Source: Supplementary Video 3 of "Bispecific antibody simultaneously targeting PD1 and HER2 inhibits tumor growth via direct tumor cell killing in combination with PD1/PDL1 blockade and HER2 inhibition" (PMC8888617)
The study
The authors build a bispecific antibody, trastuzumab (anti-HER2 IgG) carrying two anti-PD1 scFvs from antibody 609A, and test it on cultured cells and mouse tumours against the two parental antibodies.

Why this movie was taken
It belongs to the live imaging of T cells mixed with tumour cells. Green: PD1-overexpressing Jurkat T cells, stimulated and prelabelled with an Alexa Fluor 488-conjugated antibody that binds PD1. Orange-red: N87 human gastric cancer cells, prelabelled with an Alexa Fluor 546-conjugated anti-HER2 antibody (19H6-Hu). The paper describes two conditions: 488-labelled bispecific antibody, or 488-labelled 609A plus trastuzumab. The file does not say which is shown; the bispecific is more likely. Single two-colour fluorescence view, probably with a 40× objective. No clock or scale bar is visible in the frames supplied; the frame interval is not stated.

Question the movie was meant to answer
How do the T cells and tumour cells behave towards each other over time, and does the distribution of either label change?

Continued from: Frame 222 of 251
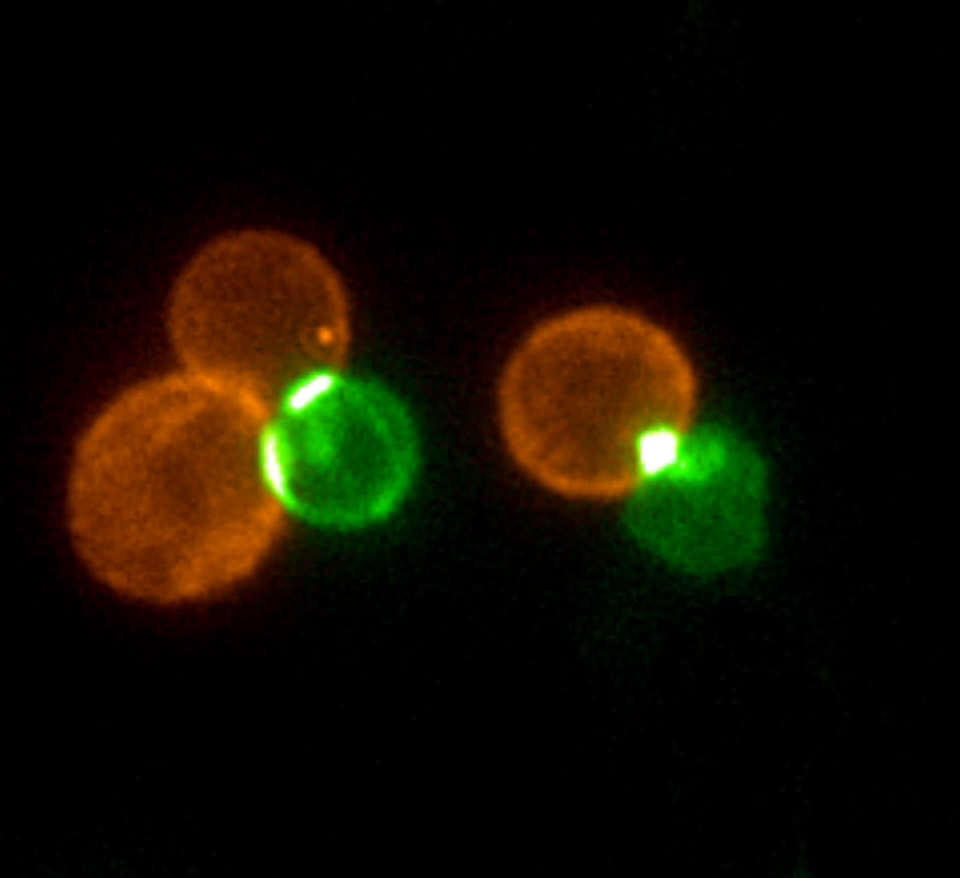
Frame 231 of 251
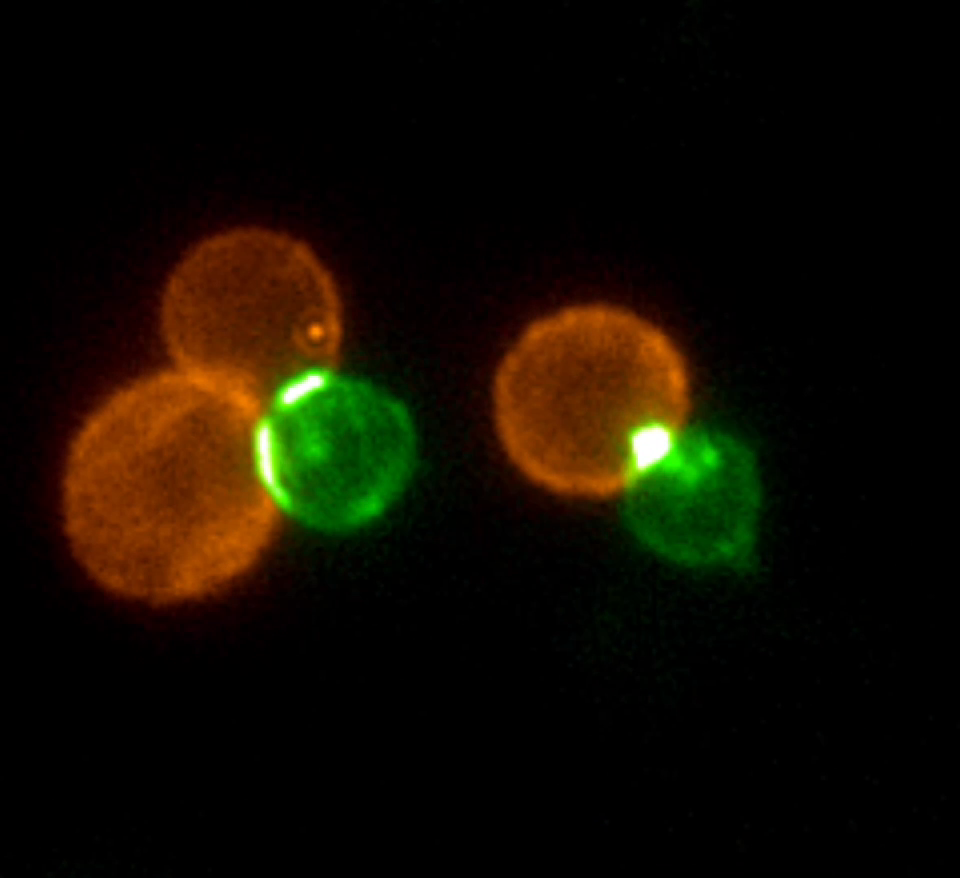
The first T cell is still deforming its body while its junction holds. Its rounded far end has become a sharp corner pointing away from the lone N87 cell, probably where the cortex contracts or a small tail of membrane is pulled out. The PD1 cluster beside the saturated band has become lobed, fitting several endosomes or folds, and the band itself has only tilted slightly.

A thin PD1 rim is visible around this cell again, with a faint bright point at the corner, so focus or the cell's tilt had hidden it at frame 222. Its brightness is still only about a third of the start, however, so the free membrane keeps some PD1 but the depletion stands.

The second T cell keeps both partners. Its PD1 band along the larger N87 cell is about as long as before, while its free rim is dimmer and patchier. That could reflect further trapping, but the band did not gain, and the changed ring around the HER2 spot again points to a focus shift. One step was followed by a held image.

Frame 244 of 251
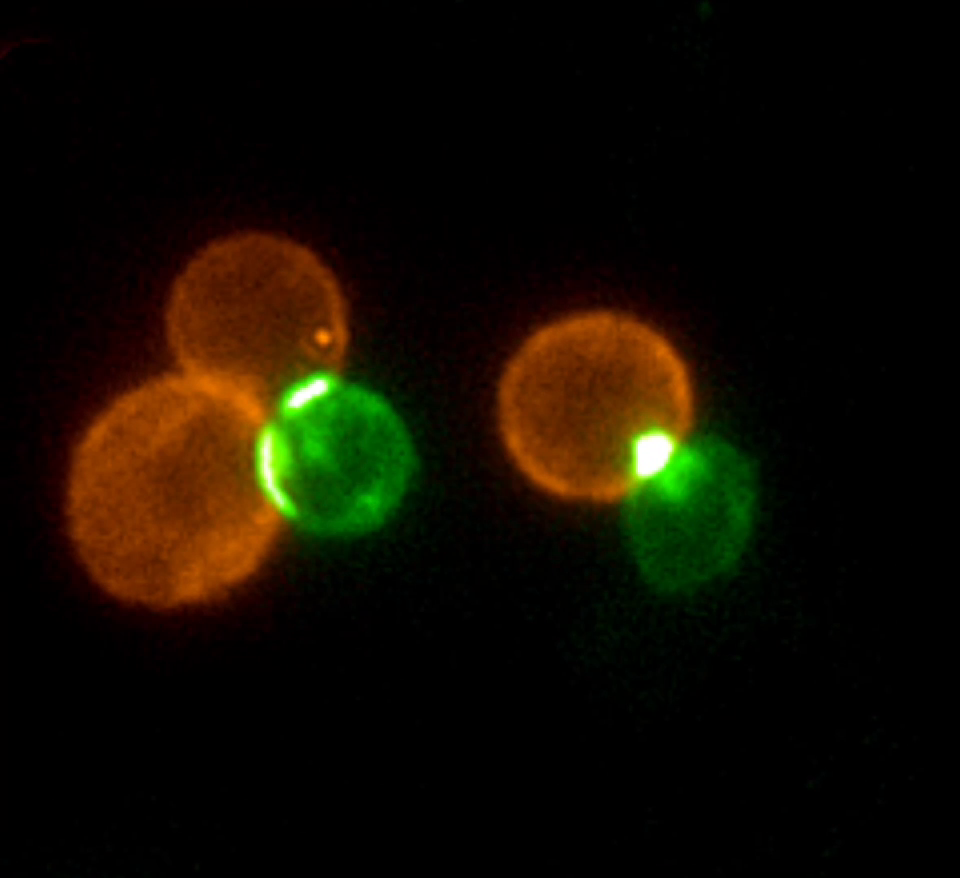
The first T cell has withdrawn its sharp far corner and relaxed into a smooth oval, still anchored to the lone N87 cell through the saturated PD1-rich junction. The corner was therefore transient, probably a brief cortical contraction or a membrane tail pulled back in. The lobed PD1 cluster has merged into a diffuse wedge tapering away from the junction, as at frame 178. Label recurring there after each reshaping favours a lasting PD1 pool beside the contact, whether endosomal or membrane-bound. PD1 on the rest of the cell is at its lowest yet, roughly a quarter of its starting brightness, continuing a gradual fall that focus shifts alone would not give.

The second T cell keeps both partners, and its far-side PD1 is about half of its start. Its curved contact with the larger N87 cell is longer, with a thinner saturated PD1 core over part of it and more fringe; spreading, tilt or focus could explain this. Again, one step preceded a held image. The lasting junctions, with PD1 drained from the free membrane, fit antibody bridging, but without the comparison condition they cannot prove it.

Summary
Antibody held on PD1 can, if it is the bispecific, also grip HER2 on an N87 cell; PD1 diffusing into the contact would then be trapped and the membranes drawn together. At frame 1, the T cells lay apart from the tumour cells, with neither label gathered at facing membranes. One T cell touched the lone N87 cell by frame 19, formed an intense PD1 spot by 33 and a broad PD1 band by 45. The second T cell touched its neighbours without enrichment at first. By frame 73 it had a bright junction with the dimmer N87 cell, and by 104 a firmer one with the larger cell. All three contacts lasted to frame 244 while the T cells repeatedly changed shape. PD1 on the far side of the first T cell fell gradually to roughly a quarter of its starting brightness, and on the second to about half. HER2 stayed around the tumour membranes, with no demonstrable gathering. Real rates are unknown: there is no clock, and only 17 separate images, each held for about 15 frames, make up the movie.

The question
The movie answers this partly. T cells touched tumour cells and stayed attached once junctions formed (frames 19 to 244). The PD1 label changed from an outline with patches to bands at contacts, with the free rim dimming: compare frames 1, 45, 119 and 244. The HER2 label did not clearly change. The pale cores that look like joint enrichment are where PD1 label overloads the display, as on a T cell touching nothing at frame 1; where PD1 is not saturated, HER2 along the contact is no brighter than the rest of the rim (73). HER2 inside the saturated cores remains unknown. Touch came before visible PD1 enrichment in the second T cell (45 to 73). The pattern fits bispecific bridging, and a related HER2/PD1 antibody couples PD1-bearing cells to N87 cells [PMC8982313]. Recruitment by PD1's own ligands is less likely if 609A blocks them, since blocking antibodies prevent ligand-driven PD1 clusters [PMC10244369]. But the condition is unidentified, and both companion movies also show PD1 gathering at contacts, so none is a visible negative control. Two T cells are few, and signalling and tumour killing were not tested.

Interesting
1. PD1 gathers and its free pool drains while HER2 hardly changes. The scarcer receptor may be pinned by HER2 in large excess. Bleaching is a weak alternative, since an unattached T cell in a companion movie lost only about a tenth to a sixth; endocytosis is a stronger one. High confidence in PD1 gathering, moderate in depletion; test with unsaturated imaging, acid stripping of surface antibody, endosome markers and tumour cells of graded HER2 level.

2. The first junction shortened from about 0.4 of the N87 cell's diameter (frame 73) to about 0.2 (244) while it doubled in thickness. Bound receptors may be consolidating, as in some immune synapses, or the disc may be tilting. High confidence in the shape change, low in the cause; test with 3D imaging and actin inhibition.

3. One T cell kept junctions with two N87 cells (73 to 244). Local trapping could allow this without one dominant polarised synapse. Confidence is high for two lasting contacts, moderate for trapping; image the centrosome and actin, and repeat with 609A plus trastuzumab.

